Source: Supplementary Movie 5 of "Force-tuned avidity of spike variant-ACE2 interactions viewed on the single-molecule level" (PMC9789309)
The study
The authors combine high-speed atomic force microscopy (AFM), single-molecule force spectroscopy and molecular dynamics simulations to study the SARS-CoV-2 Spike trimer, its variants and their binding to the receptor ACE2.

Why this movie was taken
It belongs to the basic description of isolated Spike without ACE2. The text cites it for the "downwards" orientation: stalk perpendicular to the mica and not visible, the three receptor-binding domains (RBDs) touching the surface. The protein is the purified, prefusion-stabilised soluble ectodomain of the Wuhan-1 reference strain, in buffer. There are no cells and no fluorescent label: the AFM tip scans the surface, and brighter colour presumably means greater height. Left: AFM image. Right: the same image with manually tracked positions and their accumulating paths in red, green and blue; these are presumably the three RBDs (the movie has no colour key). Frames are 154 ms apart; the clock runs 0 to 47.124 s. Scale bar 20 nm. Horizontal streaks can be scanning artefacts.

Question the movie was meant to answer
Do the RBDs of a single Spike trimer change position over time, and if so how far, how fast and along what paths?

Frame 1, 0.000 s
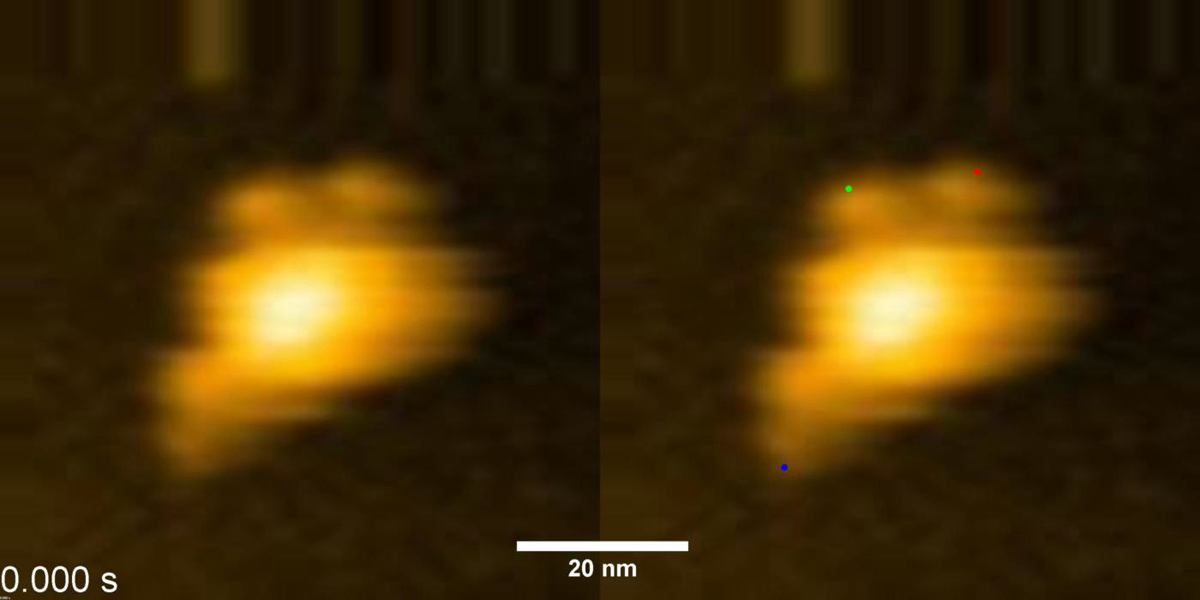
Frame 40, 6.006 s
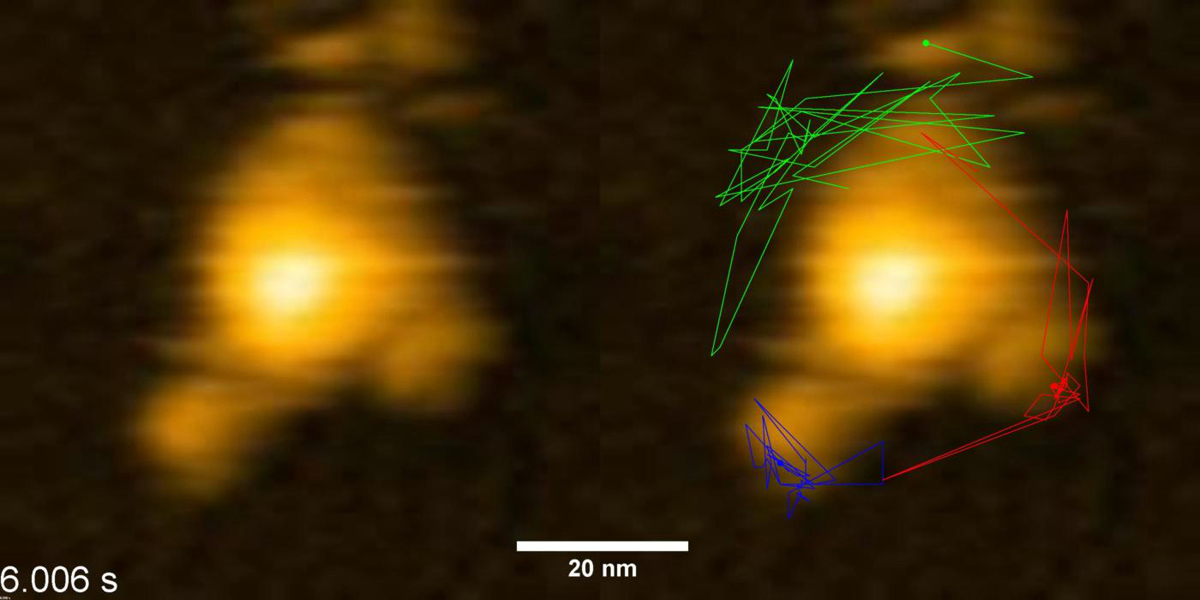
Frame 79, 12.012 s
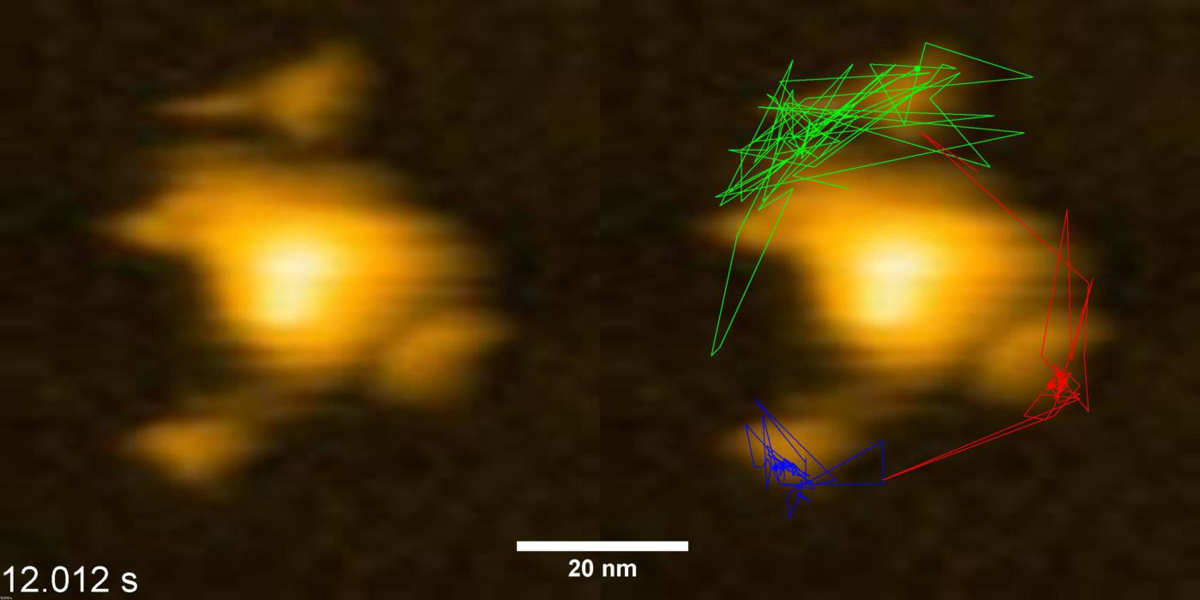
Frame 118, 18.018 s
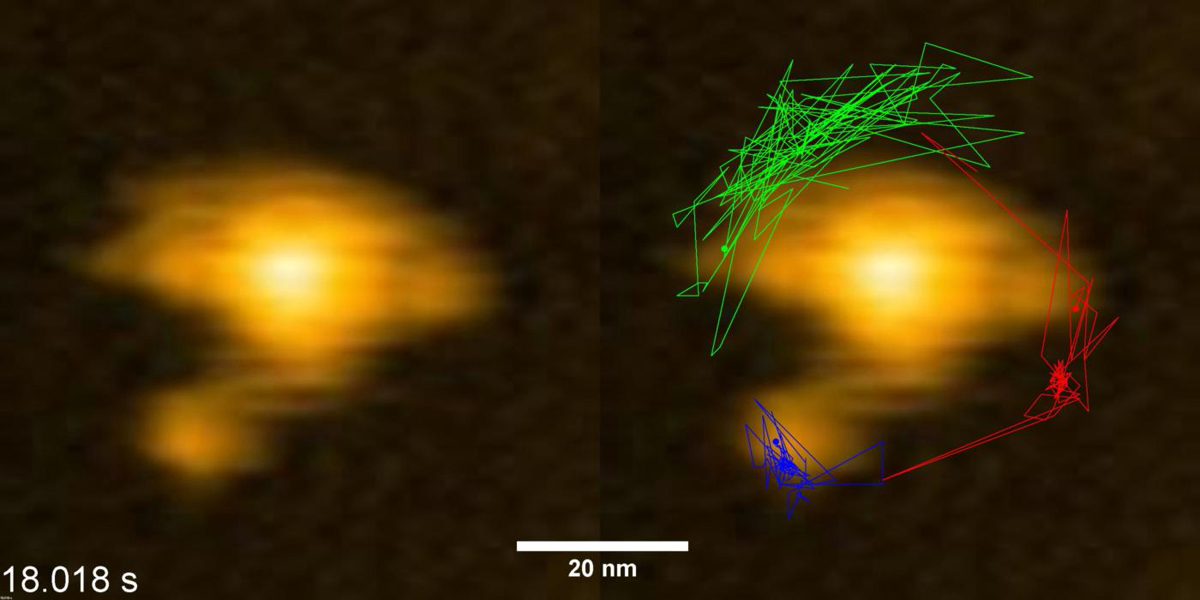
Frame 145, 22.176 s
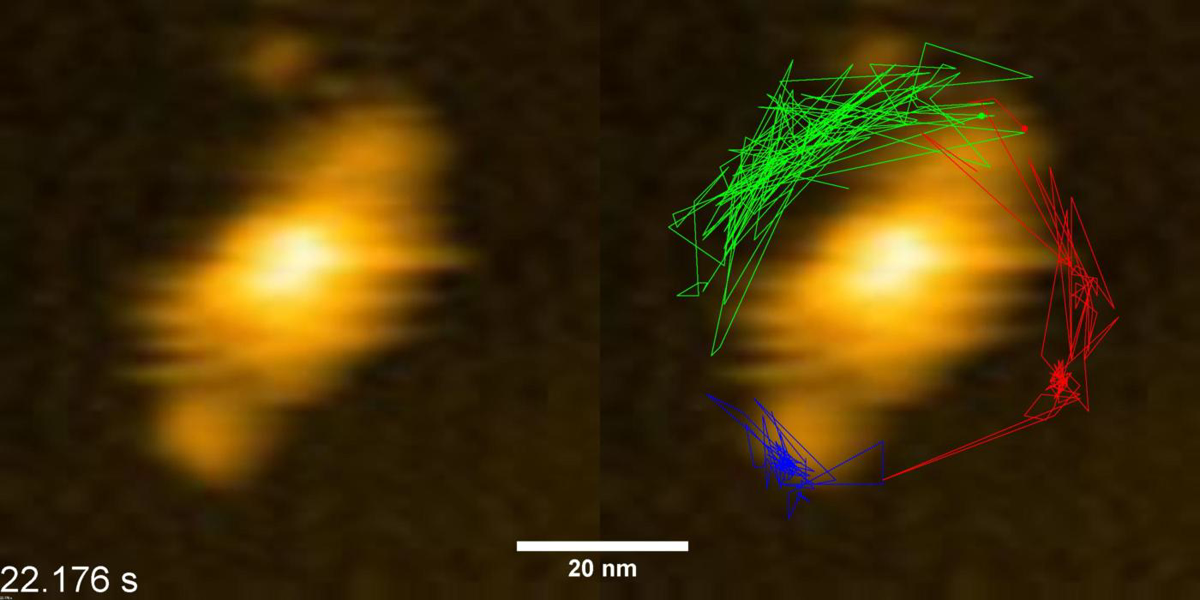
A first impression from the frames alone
The contacts loosen stepwise, so the system seems non-stationary. Seen: at first one domain roams and two are held. One held domain breaks loose at about 17.1 s (frame 112) and the other at 23.9 s (frame 156). The second domain first holds for about 20 s with brief interruptions. Its later stays are about 2-4 s or less (about 2 s before 34.8 s and about 0.8 s before 31.7 s), and from 34.8 s it is mostly away. Inference: mobility may rise with scanning time, through tip-induced loosening of S1, wear of surface contacts, or relaxation of an adsorbed trimer. Simple chance in one molecule is also possible. If real, one average speed for the movie mixes different states.

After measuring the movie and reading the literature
Spike arms grip, then slip off the surface
In one 47-second recording of a single coronavirus Spike, two of its three arms settled at fixed spots and later left them one after the other, but the third arm calmed down meanwhile and three of four companion recordings became steadier rather than looser, so steady wear by scanning is not supported as a general rule.

What cannot be tested comes first: no force series, scan pause or set of many trimers exists in these files, so the cause of release stays open. The boldest claim kept concerns two sites in one molecule.

A Spike trimer seen from above shows a bright core and small mobile lobes, which the authors take to be RBDs touching mica. The first reader proposed stepwise loosening. In the raw images the lower-right site holds a lobe for 100 frames, the lower-left one for most of frames 33-226; both are then largely abandoned. Exits per occupied second go from 0.08 to about 3.4-4.3. The core hardly moves, so drift is not the reason. Whole-particle persistence also falls, in two measures. That much favours the reader.

The course is grip-then-slip, however. Both sites are left about 0.9 times per occupied second at first and become firm only later. The supposed release at 23.9 s lasts two frames; lasting loss comes at 34.8 s. The third domain slows from about 11 to under 6 nm per frame, and the summed motion rises about 20% between halves. A lobe settles again at the end.

Of four companion movies, one (Movie 3) loosens and three (1, 2, 4) become steadier, in both measures. Counting Movie 5, two of five loosen. Manual tracks agree less well: in Movie 1 one domain speeds up. Movie 4 contains both directions: one sector is gripped for 6.9 s and released, another becomes firmer to the end. My earlier figure of a 17 s hold there bridged short gaps and is withdrawn.

This speaks against scanning time as a general driver but, with five molecules of unknown earlier scan exposure, does not exclude a weak one. Published HS-AFM shows the tip can break streptavidin-biotin at similar settings. A particle passes as the first arm lets go, though loose material is common. Streaks and noise rise slightly, and the core shrinks by about 1 nm; Movie 4's core shrinks too while it steadies, with falling peak height.

I favour irregular switching between firm and weak lobe-surface contact, at about 55%; the surface, the RBD identity and two states are inferred. The paper names stochastic RBD-mica interactions and denies noticeable dragging, but pools speeds without a time axis; Figs 1, 2 (upper part) and 4 and Supplementary Fig. 1 add no time trend for this movie. What remains is a caution: here, one mean speed mixes held and mobile periods.

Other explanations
(a) Cumulative tip-induced loosening or contact wear (20%). For: Movies 5 and 3 (2 of 5); tip-induced unbinding is published at similar free amplitude and setpoint (PMC7496922; here ~3 nm and 85-90%). Against: Movies 1, 2, 4 (3 of 5); contacts first form and one forms late; green slows. Untested by force or pauses.
(b) Relaxation or collapse of the trimer, S1 loosening (8%). For: core radius 10.0 to 9.0 nm and integrated height 95 to 75 thousand display units. Against: Movie 4 also loses core radius (8.8 to 7.8 nm) while becoming steadier, though its peak height also falls (176 to 156), so it is not a clean comparison; raw correlation between core radius and persistence in Movie 5 is 0.23, but zero after detrending.
(c) Drift of tip shape or force, or a hit by a free particle (14%). For: streak index 1.37 to 1.44-1.51 and background noise 3.3 to 4.1 rise; a particle is visible at frames 110-113 as red lets go. Against: material outside the particle is flagged in 46-75% of frames in every block (may include extended lobes), so coincidence is likely.
(d) Track identity swaps as sole cause (3%). Against: raw-pixel occupancy gives the same result.

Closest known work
Nearest: PMC7496922 (opened). HS-AFM of streptavidin-biotin on DNA origami; a site is occupied for 250 s and then empty under continuous scanning, and loss depends on line rate and setpoint. Same: long-held contact lost during scanning. Differs: specific bonds, many sites, parameter series. Left as new: the grip-then-slip time course of Spike lobes at two sites in one molecule, with opposite trends in sister movies.
PMC9789309 (source, opened): names stochastic RBD-mica interactions, pools speeds.
PMC7883093 (opened): S1 adsorption on oxides, slow scanning at 51.2 s/frame to avoid artefacts; no intramolecular motion.
Titles and openings from searches in checks showed no report of time-dependent anchoring of Spike lobes; open-access coverage only.

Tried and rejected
First tracker stuck red at its old anchor for frames 155-173; replaced. The second explains fewer red trail pixels (85%) and has 3 red and 6 blue weak segments, so step sizes are approximate.
Withdrawn from my first draft: 'one arm in Movie 4 held for about 17 s'. That run (112 frames) bridged gaps of up to two frames; the longest strict run is 45-47 frames (about 7 s), and tracked single-domain stays there are 2.0 s or less, so two lobes may share the sector.
Kymograph correlation could depend on image contrast; repeated with contrast-normalised change, same directions in 5 of 5 movies (rho: M5 0.43, M1 -0.24, M2 -0.41, M3 0.61, M4 -0.35). Its p values assume independence. Near 0 and 180 deg, fast-axis streaks can fill a sector, so the Movie 2 run near 351 deg and the Movie 1 run near 180 deg are weaker evidence. In Movie 5 the automatic 357-deg sector is a mix of core edge and lobe, so the fixed-site measure is preferred.
Collision at frames 110-113: possible, not testable.

